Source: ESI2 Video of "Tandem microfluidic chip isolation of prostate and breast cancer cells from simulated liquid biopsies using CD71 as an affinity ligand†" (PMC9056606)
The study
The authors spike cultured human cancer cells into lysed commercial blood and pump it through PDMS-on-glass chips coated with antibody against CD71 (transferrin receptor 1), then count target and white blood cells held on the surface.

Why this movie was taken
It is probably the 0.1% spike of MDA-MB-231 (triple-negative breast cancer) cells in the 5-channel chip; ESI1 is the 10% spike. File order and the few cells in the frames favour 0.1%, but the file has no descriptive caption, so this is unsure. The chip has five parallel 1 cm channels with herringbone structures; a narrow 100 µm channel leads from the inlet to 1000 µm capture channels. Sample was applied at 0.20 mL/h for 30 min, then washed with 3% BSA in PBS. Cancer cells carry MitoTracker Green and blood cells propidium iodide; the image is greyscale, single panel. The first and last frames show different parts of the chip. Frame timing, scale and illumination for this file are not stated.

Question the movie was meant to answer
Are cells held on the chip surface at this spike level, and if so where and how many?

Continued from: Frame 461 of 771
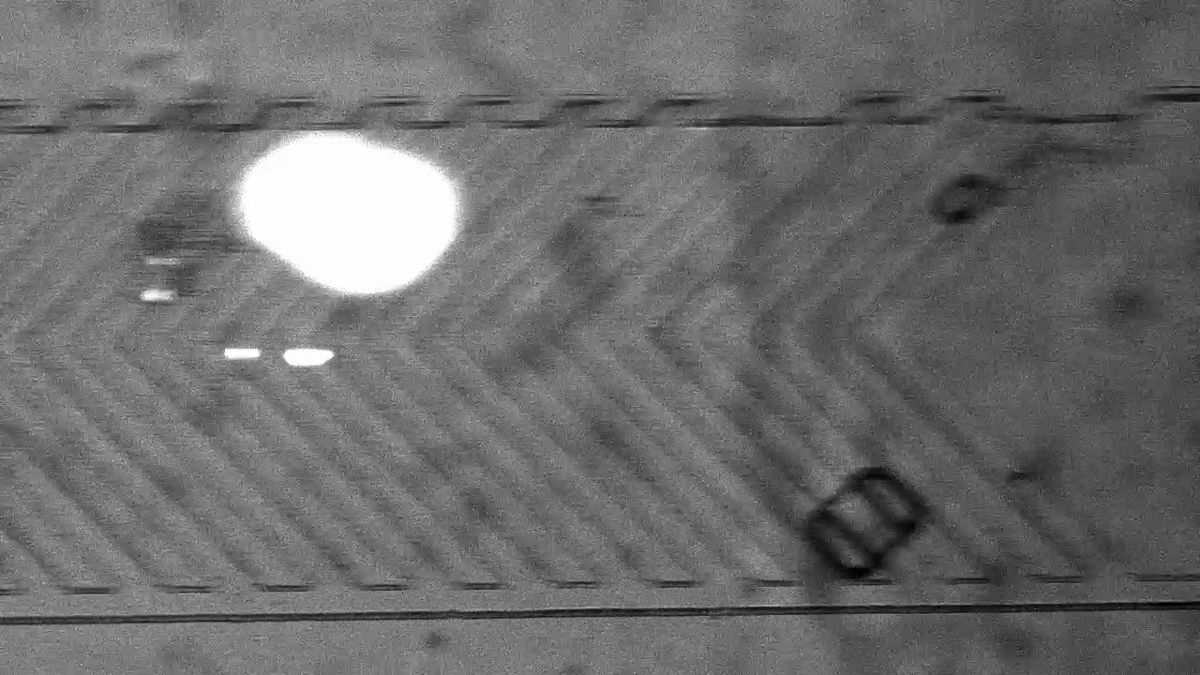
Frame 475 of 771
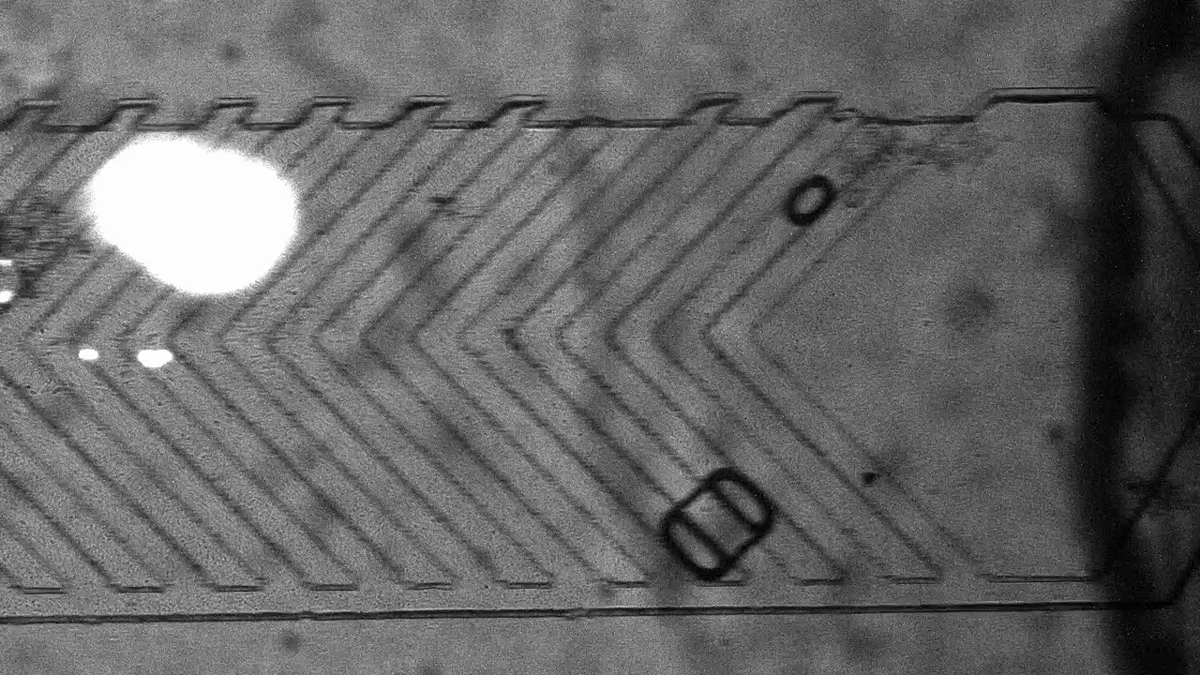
The middle channel keeps hold of its last few cells while debris slides past them. While the view rests and then moves toward the outlet, a single body, a touching pair and two bodies in the debris patch keep their places relative to the ridges. A small granular clump beside the single body meanwhile moves about 50 µm downstream, around it and toward the pair. The body does not follow, so it is attached firmly enough to resist this flow. In focus, most are about 25–35 µm each, enlarged by saturation, which still suits MDA-MB-231. The smaller one in the patch, nearer 15 µm, could be a stained white cell.

The last ridges and visible outlet are now sharp and show no bright cells, weakening my worry that blur hid some. Upstream capture or earlier washout would both explain this.

Other granular debris, probably aggregated remnants of lysed blood, stays at a nearby tip without a cell and by the side wall near the last ridge. Loose debris can thus pass a site that keeps a cell, while other debris is retained without one, so flow and not CD71 alone helps set where material collects. The boxy bubble and a smaller oval one stay pinned although fluid is moving past.

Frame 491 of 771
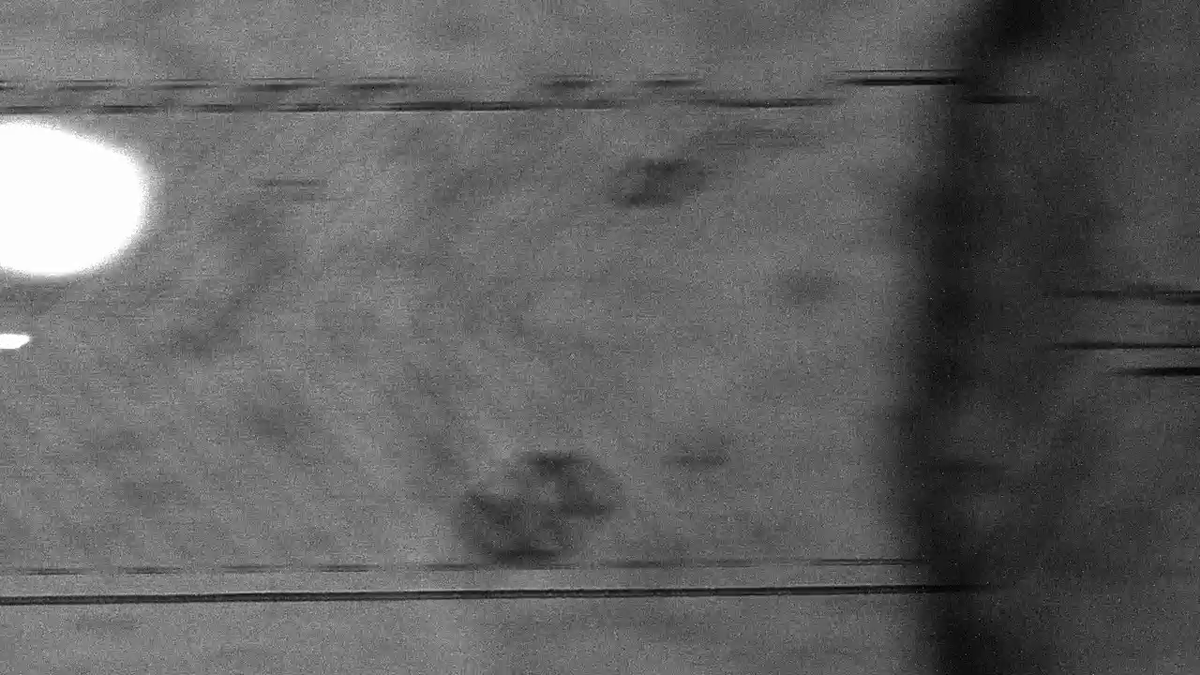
The last cells of the middle channel stay held: while the view rests, the single body and the touching pair keep their places at neighbouring chevron tips, and the pair keeps its two-lobed outline and orientation. No bright body arrives, rolls or detaches. Since loose debris was moving past these same tips moments earlier, their attachment is probably resisting flow. In focus they measure roughly 25–30 µm each, still enlarged by saturation, which suits MDA-MB-231; the larger sizes I gave earlier partly reflected smear.

Granular debris, now sharp, lies beside these bodies and more heavily around the next tips downstream, where no bright cell sits. A small clump, probably the one that slid past the single body, now lingers against the ridge beside the pair, while the heavier patches stay put. Material without any visible cell is therefore retained at the same kind of site, and the debris could be snagging on cells, snagging cells itself or masking antibody; CD71 binding is not isolated here.

The view then slides toward the outlet, where no bright body is seen, though motion blur could hide dim ones.

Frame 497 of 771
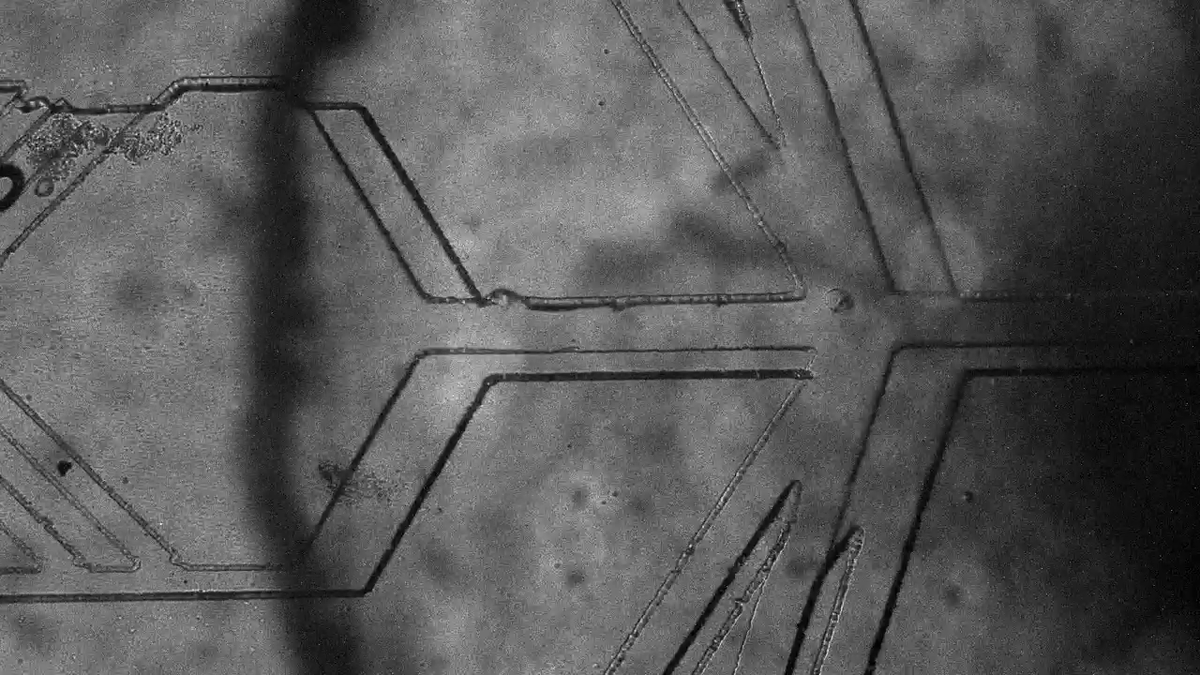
The middle channel has no visible stained cells at its exit: the outlet chamber, narrow exit passage and lit part of the junction, where arms from other channels join, are now sharp and show no bright body. This largely removes the doubt that blur left over this stretch. Uncaught cells would have to leave this way, so none is sticking or passing here now. With fluid lately seen carrying debris down this channel, that fits capture upstream, earlier washout or simply long gaps between rare cells, and cannot give capture efficiency. The darkened far side of the junction could hide a dim cell.

Granular debris, probably lysed-blood remnants, clings at the side wall by the last ridge, with a smaller patch at the tapering wall. It lacks bright cells, so material is retained without detectable tumour cells. The oval bubble keeps its place beside the debris. A round-rimmed body at the junction stays put, but at roughly 50 µm and without bright signal, it is more likely a bubble or debris than an MDA-MB-231 cell.

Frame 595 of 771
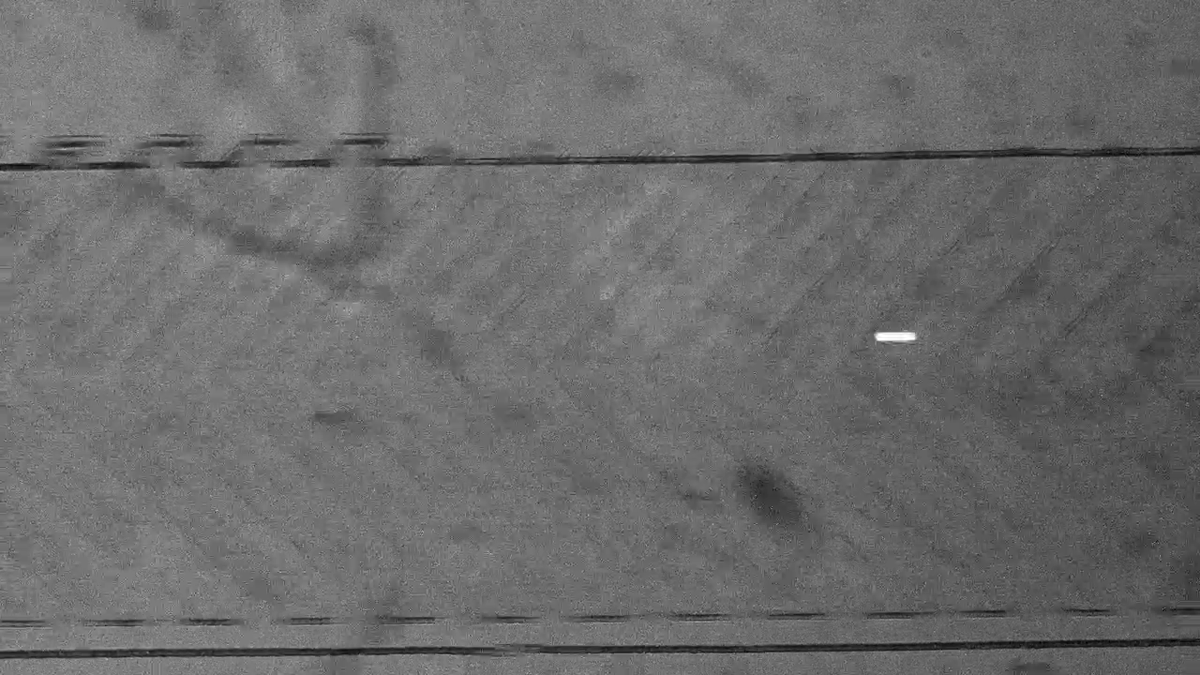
A channel beside the middle one is holding cells too, but more sparsely. While the view travels from its outlet end back toward the inlet, a sharp stretch about 2.4 mm long shows only two large bright bodies. Both are round and roughly 25–30 µm across, enlarged by saturation, which suits MDA-MB-231. They keep their places on the ridges while a small, dark, unstained body drifts downstream among the chevron tips between them, so they are held against flow. One probably remains in view now, its streak following the direction of viewing. No arrival or release of a bright body is seen, and the stain cannot be identified.

Nearer the outlet, two smaller bright bodies, one about 13 µm, also keep their places; they fit stained white cells or particles better. A large bubble beside the wall there is likewise pinned.

Both large bodies lie close to the chevron tips, again fitting delivery by the herringbone swirls. Here no obvious granular clump or bubble lies beside them, so snagging in debris is a less likely explanation than in the middle channel. CD71 binding gains some plausibility, although ridge lodging and non-specific sticking remain possible. The outlet end shows no large bright body, but blur limits that. The different numbers between channels could reflect uneven inflow or chance at a rare spike.

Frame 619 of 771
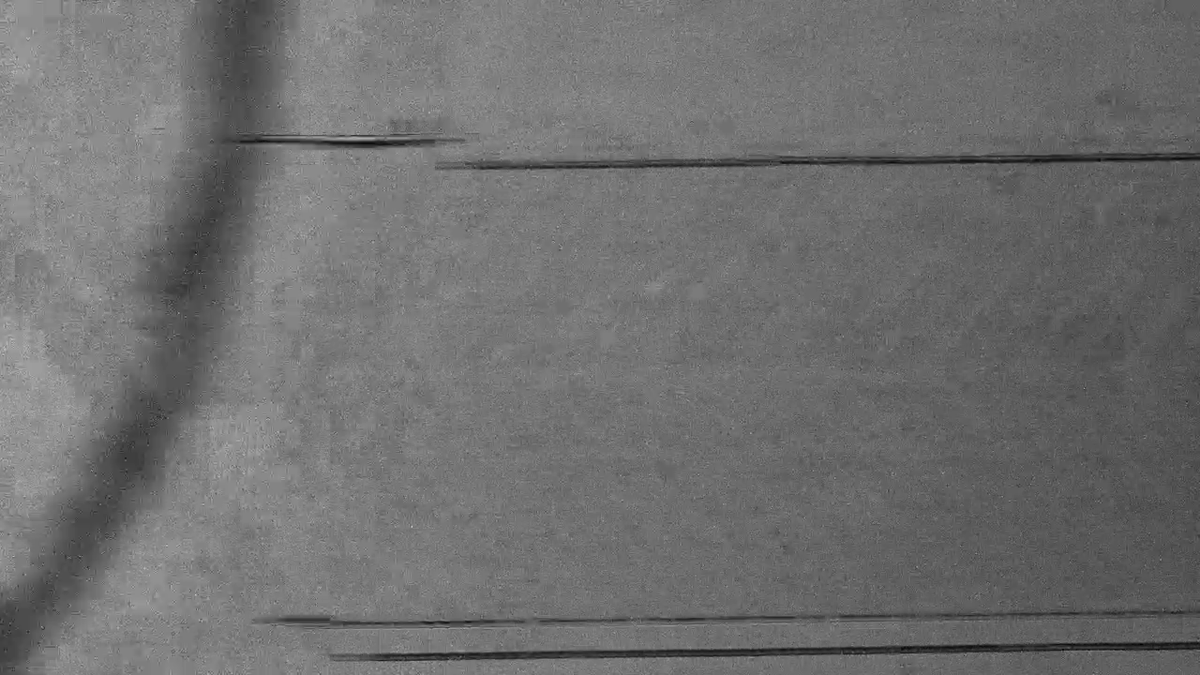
The inlet half of this side channel holds no visible stained cells, so its few cells were caught farther downstream or never touched the surface here. About 3.8 mm of ridges comes into focus without a bright body, even at the chevron tips. The cell seen before left sight because the view moved toward the inlet, not because it detached. Sparse capture here weakens my idea that rare cells are mainly caught near the entrances; uneven inflow or chance at a rare spike could explain it.

A compact dark body of roughly 20 µm keeps its place among the ridges but lacks bright signal, so it is more likely debris or a particle than a labelled MDA-MB-231 cell. Near it in time, a thin unstained filament tumbles slowly downstream over a ridge, so fluid is moving here and the fixed body resists it. No bright body drifts past. The ridges overrun one side wall and stop short of the other, which could make the swirls unequal and alter where cells touch antibody. The entrance is now blurred, so a dim cell there could be missed.

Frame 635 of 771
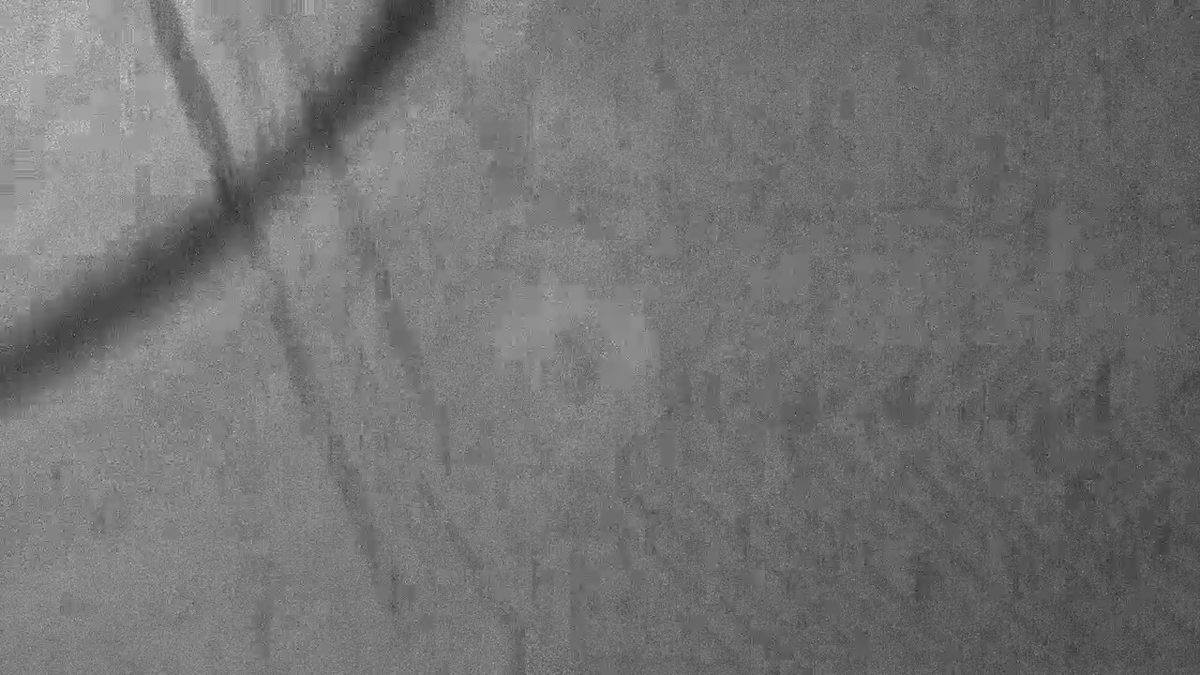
The entrance of this side channel has not captured any visible stained cells. The view rests there long enough for the first ridges and their chevron tips to become sharp, and no bright body is held, drifts past or detaches. This largely removes the doubt blur left over the entrance, though a weakly stained cell could be lost in the transmitted light. The empty stretch now runs from the first ridge through the inlet half, so the few cells farther along passed these ridges without being kept, perhaps because they missed the walls or bound too weakly.

A small dark deposit stays at one early chevron tip, probably debris, so material can collect here without a stained cell. The diffuse dark spots also lie outside the channel walls and are not captured cells. The visible feed arms show no obvious stained body.

The view then shifts toward the neighbouring channel, where blur hides whether cells are held; the broad pale ring there is far too large for one cell.

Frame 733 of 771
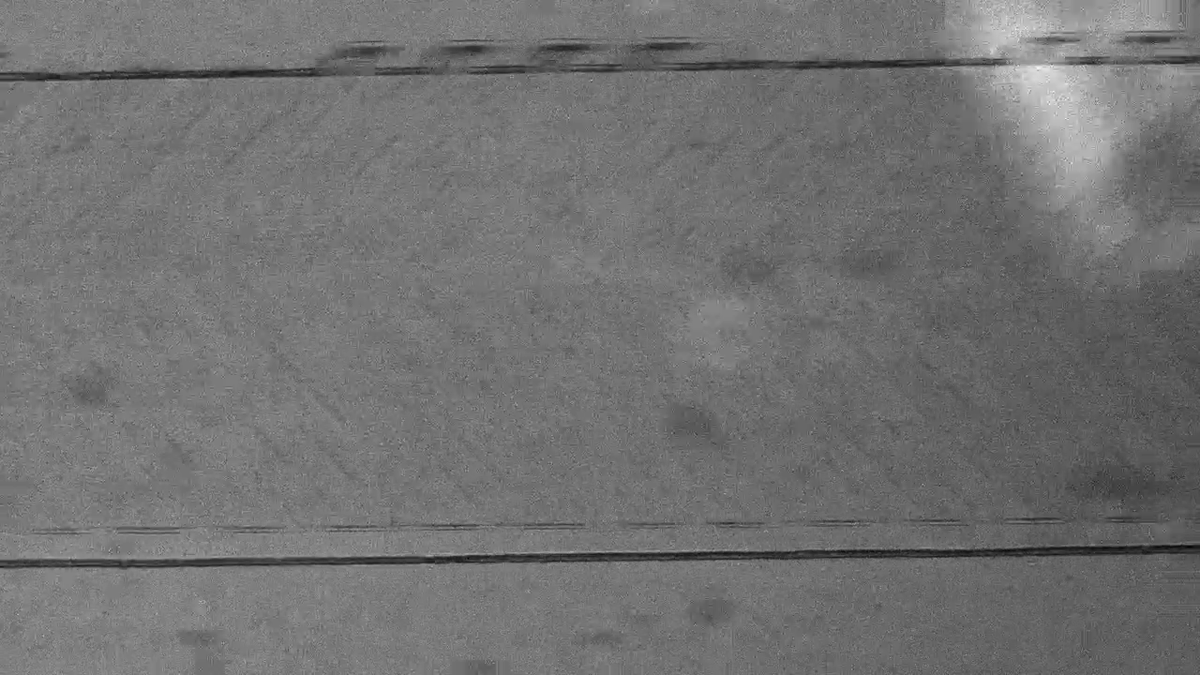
This stretch of a capture channel has retained no visible stained cells. The view rests at the entrance of what is probably the opposite outermost channel, then slides downstream. More than 5 mm of ridges are sharp enough to show a labelled cell, yet no compact bright body of cell size is held or drifts past, even at the chevron tips. Small unstained specks do drift downstream, at the entrance and again along the ridges, so the channel is open and still being perfused. Cells may not have entered, may have passed without binding, or may have washed out. Together with the crowded middle channel, this strengthens the idea that cells were delivered unevenly, though chance at a rare spike remains possible.

A bright disc about 175 µm across lies at one side wall, far too large for an MDA-MB-231 cell; ridges show through it, so it is probably out-of-focus material. The larger glow now at that wall also cannot be counted as a cell. A dark, haloed body at one chevron tip is likewise probably defocused debris. The current motion blur could hide dim cells farther along.

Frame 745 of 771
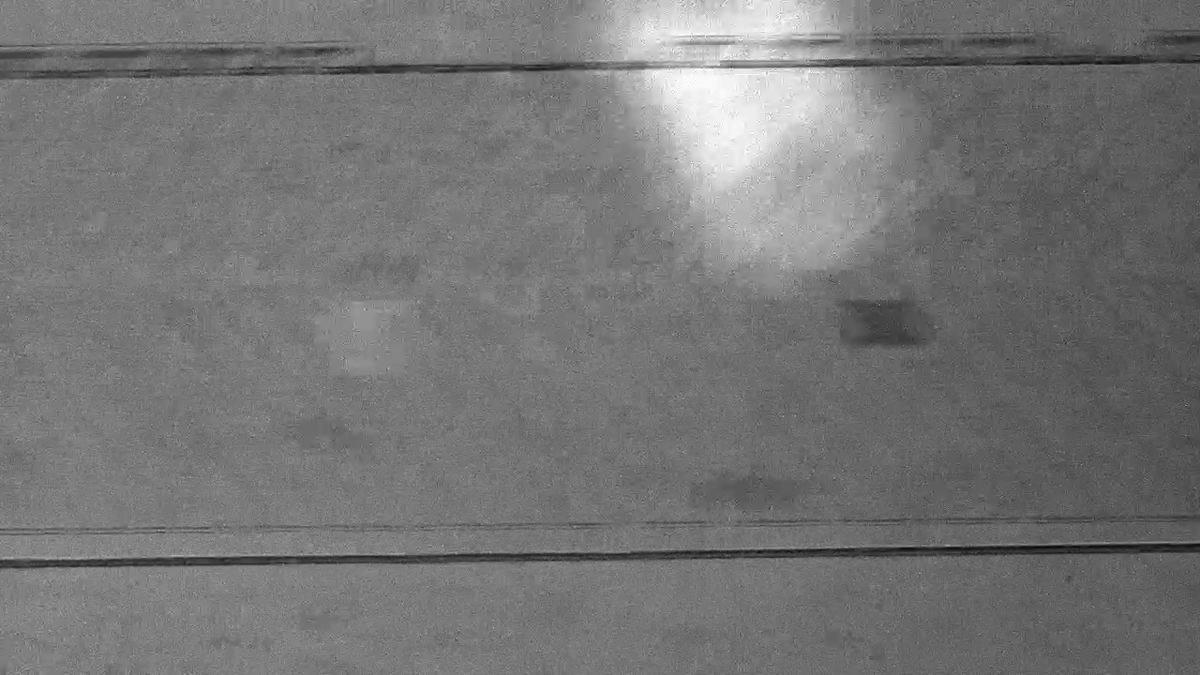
This stretch of the probable opposite outermost channel still holds no visible stained cells, although the view rests long enough for about 2.4 mm of ridges to become sharp. No compact bright body sits at the chevron tips or on the ridge arms, and none arrives or drifts past. This removes the worry that motion blur hid labelled cells here, except beneath the large glow at one wall. It also adds to the evidence that tumour cells entered the channels unevenly, or passed here without binding.

A dark round body of roughly 20 µm stays beside one chevron tip. It is the right size for a cell but lacks bright signal, so debris or an unstained cell is likelier than a labelled MDA-MB-231 cell. The dark-rimmed oval farther along is about 100 µm and is probably a small bubble. Both stay fixed against the ridges, so nothing here reveals flow.

The view then slides farther downstream, and blur again hides single cells.

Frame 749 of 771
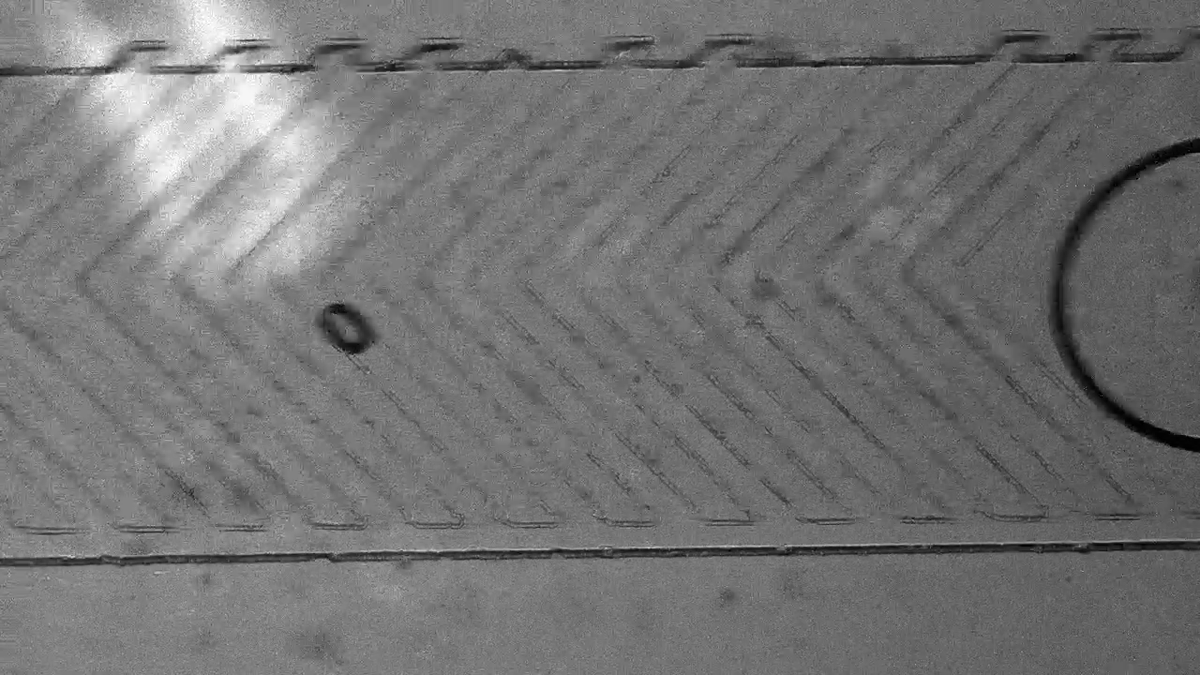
The newly sharp part of this probable outermost channel also holds no visible stained cells. Ridge arms and chevron tips across about 2.5 mm carry no compact bright body, and none drifts past. This extends the empty run and removes the doubt that blur left here, except beneath the glow. The glow keeps its place beside the oval bubble as the view slides, so it belongs to the chip, probably as out-of-focus fluorescent material hundreds of micrometres across.

A much larger smooth, dark-rimmed body, roughly 650 µm across, comes partly into view and is almost certainly a trapped bubble. No ridges are visible inside the part seen, so it either hides antibody-coated ridges or sits beyond the last of them; either way it would force fluid and cells through the gaps beside the walls. Its added resistance could also divert sample into other channels. That offers a physical reason for the uneven inflow I suggested, but only if the bubble was present during loading. Neither bubble visibly advances, although specks drifting farther upstream show that the channel is not blocked.

